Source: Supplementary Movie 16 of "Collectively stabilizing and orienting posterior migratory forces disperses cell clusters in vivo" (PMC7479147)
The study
The authors use two-photon imaging of living Drosophila embryos to study how primordial germ cells (PGCs), which begin as a cluster enclosed by the endoderm, become individual cells, and what the receptor Tre1, myosin II and cell-cell adhesion contribute.

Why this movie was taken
To follow the adhesion molecule E-cadherin in single cells in a native setting. Wild-type PGCs carrying E-cadherin-3xGFP (knock-in) and lifeact-tdTomato (F-actin) were transplanted into wild-type embryos carrying only lifeact-tdTomato, so the E-cadherin-GFP signal should come only from transplanted cells. Two panels show the same field: grey (left) and green (right). No channel label is visible in the frames supplied; by analogy with other movies in the paper, grey may be lifeact-tdTomato and green E-cadherin-3xGFP, but this is unsure. The printed clock runs from 0 to 22 min over 12 frames (about 2 min apart if evenly spaced). No scale bar is visible in the frames supplied.

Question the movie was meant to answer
Where is E-cadherin in a wild-type PGC, and does its level or distribution change over the period of cluster dispersal?

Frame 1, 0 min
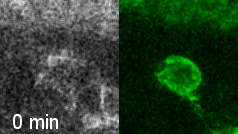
The cell in view is a primordial germ cell that was transplanted into a host embryo, so its E-cadherin-GFP can be followed without a matching signal from its neighbours. Germ cells begin as a compact cluster inside the endoderm, the future midgut, and hold one another through E-cadherin, whose extracellular domains bind between cells and whose catenins link to cortical actin. To leave, they must loosen those contacts and polarise. Earlier work showed that the receptor Tre1 directs this step, with E-cadherin reduced around the cell periphery and enriched in the tail. The movie asks whether one wild-type cell lowers its E-cadherin or simply moves it.

At the start, E-cadherin lines nearly the whole cell surface, with weaker signal and a few spots inside, possibly vesicles; the darker interior is probably the nucleus. The cell is already asymmetric: a thin, E-cadherin-positive strand runs from one end, probably a tail still attached to a neighbour, while the opposite side is indented, perhaps by an unlabelled cell or beside a protrusion poor in E-cadherin. Patchy signal in the presumed F-actin panel lies near these sites, but host cells carry lifeact too. Diffuse signal from surrounding tissue is probably autofluorescence, since the host lacks GFP.

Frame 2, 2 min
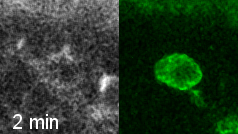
The germ cell has rounded into a smooth oval while its E-cadherin stays around nearly the whole periphery, with no clear drop in level. The indented side has filled out: E-cadherin now outlines a shallow bulge there, and a brighter band lies inside, roughly where the indented edge had been. Cortical tension may have relaxed locally so that the membrane pushed outward, though a small change in focal plane could look similar.

At the other end, the tail is now a short, wider piece joined to the body by a faint neck, and its fine distal strand is no longer visible. The tail may be retracting or thinning toward release, or simply leaving the plane.

The tail points toward a rounded, E-cadherin-positive object now clearer at the edge of the field. This could be another transplanted germ cell, so my autofluorescence reading may not hold there. The strongest presumed F-actin patch lies outside this cell's outline, probably in a neighbour.

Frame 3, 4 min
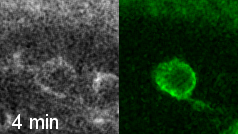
The germ cell is still tethered: its tail is again a long, thin E-cadherin-positive strand, running from the body through a small, hollow-looking swelling and on toward the other labelled object, now mostly out of view. This weakens my reading that the tail was retracting; the distal strand had probably just left the focal plane. The swelling may be a pocket of cytoplasm caught in a membrane tether as the body pulls away, though the movie cannot show tension directly.

The body has become rounder, and E-cadherin still surrounds it. The signal is strongest along the flank beside the tail base and weaker and more ragged on the opposite side, where small projections may be forming. The grey panel now outlines this same cell, with a bright streak along the E-cadherin-rich flank, which supports its being lifeact. Cortical actin probably underlies the adhesion molecule there, but a touching host cell could contribute. One frame cannot establish lasting redistribution.

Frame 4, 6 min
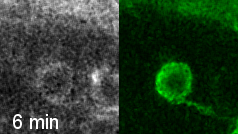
The germ cell is rounding up while staying tethered, and the tether is lengthening. The swelling now sits farther from the body and has drawn out into a spindle, with a longer E-cadherin-positive neck behind it. A faint strand continues toward the labelled object, which strengthens the reading that the two are germ cells still joined. Stretching between separating cells would produce this, although the swelling could also be travelling along the tether.

The body is nearly circular, and most of its ragged edge has smoothed. A very faint E-cadherin fringe still reaches beyond the rim on the side away from the tail, where the ragged edge was two minutes ago, so fine projections or an out-of-focus surface may persist there. The round outline suggests fairly even cortical tension, probably from actomyosin, without a clear leading protrusion. Its slightly smaller profile may reflect focus.

E-cadherin still rings the body without an obvious drop, and the brightest stretch now lies mainly on the side away from the tail. The flank enrichment and its presumed F-actin streak have not persisted, which argues against stable redistribution there. Tail E-cadherin remains dimmer than the body's.

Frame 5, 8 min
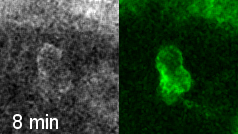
The germ cell has broken its round symmetry. Within about two minutes it has pushed a large rounded lobe out on the side away from the tether, advancing its front by roughly a third of a cell diameter and leaving a shallow, oblique waist between this lobe and the rest of the body. The dark interior, probably the nucleus, lies in the lobe and reaches the waist with no E-cadherin boundary across it, which favours one deforming cell over division or a second cell. Rear contraction probably drives cytoplasm into a locally yielding cortex, although squeezing through a gap could also make a waist.

E-cadherin is now uneven, but not in a simple front-to-rear gradient. A thin, dimmer rim surrounds the new lobe, one waist flank and the middle of the rear half are bright, and the rearmost bulge is about as dim as the front. Spreading membrane could dilute E-cadherin in both bulges while folded or obliquely viewed membrane concentrates it between them, so active transport is not required. Presumed F-actin outlines the front lobe most clearly, so this lobe is not an actin-free bleb now.

The tether has faded to a small ring and faint fragments, perhaps thinning or breaking up, but its earlier disappearance makes release uncertain.

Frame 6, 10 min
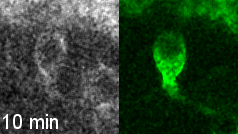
The germ cell has become clearly front-to-rear polarised. The lobe has expanded and advanced away from the tether, while the bulky rear has narrowed into a neck and short tail, so cytoplasm has probably been driven forward from a contracting rear. The dark interior, probably the nucleus, lies in the broad front, which supports one deforming cell rather than a division. The shallow mid-cell waist has gone, and the deep neck lies much nearer the rear, farther back in the field as well as relative to the advancing cell. A rearward-moving cortical contraction therefore fits slightly better than passage through one fixed gap, though these may be two separate constrictions. Migrating Drosophila germ cells are known to carry cortical actin and myosin II rearward in a global flow [PMC9473612]; such a flow could also carry actin-linked E-cadherin, but none is resolved here.

E-cadherin fills the tapered rear and neck brightly, fades along the flanks and is barely distinct at the front edge, at about half the rim's average. This extends the earlier unevenness and suggests redistribution more than wholesale loss, though crowded rear membrane and a defocused front could exaggerate it. Presumed F-actin streaks line one front flank and the opposite tapering flank, possibly with host-cell contribution.

The tether's ring is gone, but a faint fragment remains in line with the tail, so release is still unproven.

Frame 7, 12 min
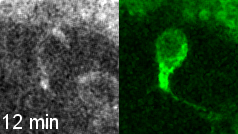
The germ cell has drawn its rear into a compact tail, and it is still tethered. The broad, tapering rear of two minutes ago is now a narrow stalk behind a rounded body, while the front has advanced only slightly, so this step is mostly rear contraction, probably driven by actomyosin. A bright spot of presumed F-actin at the tail's end fits that, though myosin is not imaged and a touching host cell could contribute. Another actin patch lies at the front edge.

E-cadherin is brightest in the stalk and along one flank, and dimmer but still present around the front. Rear enrichment now looks sustained, unlike the brief flank patch at 4 min, which favours lasting redistribution. Membrane packed into a narrow stalk would also look brighter, so concentration per membrane area remains uncertain.

A fine E-cadherin-positive strand again runs from the tail toward the other labelled object, so the tether had not broken up at 8 min as I suggested; it had probably left the focal plane. A second, very faint and short E-cadherin spur leaves the tail's end on the opposite side, perhaps another retraction fibre or attachment point.

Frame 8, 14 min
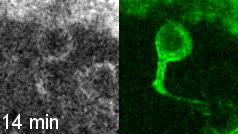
The germ cell is moving its body away from a tail that stays put. The front has advanced while the tail's end has barely shifted, so the stalk between them has become longer and slimmer. That suggests the end is anchored, probably by adhesion to a neighbour, and that the stalk is being stretched as well as contracted. The tail's end has flared into an angular foot, bent toward the tether still running to the other labelled object; its opposite corner may mark a second attachment or a local pull.

The stalk now shows two E-cadherin-lined walls with a dimmer core, so crowded membrane probably explains part of its earlier solid brightness. E-cadherin remains strongest in the foot, where a presumed F-actin patch also persists, consistent with an actin-backed adhesive tail. The body has rounded up, its bright flank has evened out, and its front rim is distinct again. This weakens the case for progressive loss at the front; focus probably exaggerated the earlier dimness.

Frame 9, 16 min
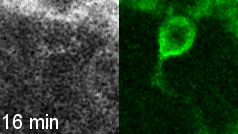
The germ cell keeps moving its body away from a tail end that stays nearly where it was, which supports anchorage there. The body has advanced by a small fraction of its diameter and become a teardrop, its rear drawn to a corner where the stalk joins. The two-walled stalk is now a faint, thin strand, and the foot and tether beyond it have dimmed too. Stretching could thin the stalk while its cytoplasm and membrane drain into the body. However, the neighbouring cell's outline and the foot's patch in the presumed F-actin panel have also faded, so a shift of focal plane probably explains much of the dimming. The faint continuity means release is not shown.

E-cadherin still rings the body and is now brightest along its rear margin beside the stalk, with a more diffuse front. Some may have flowed back from the stalk, or this plane may simply cut the rear membrane more sharply. Either way, the foot's dimming cannot yet be read as E-cadherin loss, and the body shows no clear drop.

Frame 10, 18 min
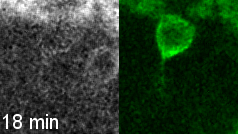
The germ cell has stopped advancing appreciably and is reshaping: its teardrop body is now a wedge, with a blunter, angular front beside the surrounding tissue and straighter sides converging on the tail base. Tension along the tail, rear contraction or confinement by that tissue could each produce this shape.

The tail is now a faint, nearly straight E-cadherin-positive strand, slightly displaced sideways. It broadens into a weak, blurred swelling where the foot has been since 14 min, while the tether beyond is no longer distinct. The swelling is probably the foot going out of focus in place, which keeps the anchorage reading alive and argues against its having been drawn into the body. Because these structures have left focus and returned before, release is unproven.

E-cadherin remains brightest where the rear margin meets the tail, and a weak presumed F-actin streak follows that margin, consistent with an actin-backed rear. The front is dimmer but still outlined. The more diffuse interior signal could be internalised E-cadherin, though a plane nearer the cell surface would also hide the dark nucleus. Rear bias therefore persists without clear overall loss.

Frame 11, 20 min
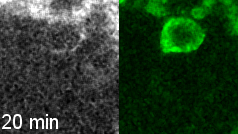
The germ cell has shortened along the tail axis and widened across it, as expected if the pull along its tail had eased. Its pointed rear is now a flat margin, and the body, with its probable nucleus, has shifted sideways toward a small new corner on one flank, perhaps a fresh contact or protrusion. The strand behind the old tail base is no longer detectable, but a very faint haze remains near where the foot had been. The tail may have broken from the body and left its foot behind, or the whole tail may lie outside the plane. Other labelled germ cells in this study either shed or keep their tails, so both outcomes are plausible, and this plane cannot separate them.

E-cadherin still forms a complete ring, brightest along the rear margin and the flank beside the old tail base. Rear bias therefore outlasts the visible strand, without clear overall loss. A presumed F-actin line now follows the rear margin and continues toward the new corner, consistent with cortical actin there. The dark interior has returned, so the diffuse signal at 18 min was probably a plane effect rather than internalised E-cadherin.

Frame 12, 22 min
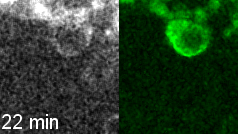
The germ cell has rounded its rear and become two-part without advancing further. The flat rear margin is now a smooth curve, and the sharp corner at the old tail base has gone. The body has shifted sideways again, by roughly a sixth of its diameter, and the dark interior, probably the nucleus, has moved farther than the cell outline. That leaves a nucleus-free, E-cadherin-bright lobe on the opposite front flank, set off from the nucleated part by a notch. The lobe does not reach beyond the cell's earlier front, so displacement of the nucleus and cell body explains it as well as a new protrusion would; an obliquely cut surface or overlapping cell could also look similar. The side corner seen at 20 min has not persisted. With no trace now of the strand or of the foot's haze, the tail has either been released or lies wholly outside the plane.

E-cadherin still forms its brightest, sharpest band along the rear and the flank adjoining the lobe, dimmer on the opposite flank; the lobe's diffuse signal cannot be assigned to membrane or interior. Presumed F-actin faintly outlines the body, with a spot on the dimmer flank, near where the corner had been. Across the movie, this cell's E-cadherin becomes rear-biased without obvious wholesale loss, but a modest reduction cannot be excluded in a single plane.

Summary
A primordial germ cell leaves its cluster by loosening E-cadherin contacts and moving its body away from a trailing tail. Other work on Drosophila germ cells shows rearward cortical flow of actin and myosin II during migration [PMC9473612], but myosin was not imaged here. At 0 min, E-cadherin lined almost the whole cell surface, and a thin strand ran toward another labelled object, probably a second germ cell. The cell rounded by 6 min while the strand lengthened. At 8 min it pushed out a front lobe away from the strand, with E-cadherin brightest in the middle and dim in both end bulges; by 10 min the bright zone filled the tapering rear. By 12 min the rear was a compact, E-cadherin-rich stalk, still tethered and with a presumed F-actin spot at its end. From 14 to 16 min the body advanced while the tail's end stayed nearly in place, suggesting anchorage. The tail then faded: a blurred swelling stayed where its end had been at 18 min and perhaps, as faint haze, at 20 min, with no trace at 22 min. Release leaving the foot behind, or loss of focus, fits this better than complete absorption. The cell ended beside surrounding tissue, its probable nucleus displaced sideways, with a sharp E-cadherin band along its rear.

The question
The movie answers this partly. E-cadherin lies around the cell periphery and in the tail. Its distribution changes from a nearly complete ring without a lasting bias to rear enrichment: the rear part of the rim was about 0.9-1.3 times as bright as the front at 0-6 min, and about 1.3-1.8 times from 10 to 22 min. The stalk was brightest at 12-14 min, and the bias persisted after the tail had gone from view. The level shows no wholesale loss: total signal in the plane stayed between about 10% below and 25% above its starting value, and average rim brightness at 22 min was within about a tenth of the start. These are single-plane values from display-scaled images, with some saturated pixels at the rear and nearby tissue adding light to the front late on, so a modest reduction around the periphery cannot be excluded. Membrane crowding also affects rear brightness. This is one cell, and its initial adhesion to a cluster is not directly shown.

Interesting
First, the long E-cadherin-positive tether, with a travelling or stretching swelling (4-6 min), may be an adhesion-derived membrane strand or a remnant of incomplete division. I am fairly sure it exists, but unsure of its origin. Midbody markers, and a photoactivated cytoplasmic tracer to test continuity, would distinguish these.

Second, a shallow waist near the middle of the cell at 8 min was replaced by a deep neck nearer the rear at 10 min, while the probable nucleus occupied the front. The constriction also lay farther back in the field, so a rearward contractile wave, as global cortical flow might produce, fits slightly better than one fixed gap. Confidence is moderate for the shape change and low for the cause. Myosin II imaging with a nuclear marker and labelled host membranes, in volumes and every few seconds, would test it.

Third, rear E-cadherin outlasted the visible tail. The foot's lingering signal makes wholesale return of tail material less likely, which favours E-cadherin held at the rear or drained from the stalk alone. Confidence is moderate for the persistence and low for its cause. Photoconverting tail E-cadherin, and measuring its ratio to a membrane marker, would separate recycling, retention and membrane crowding.

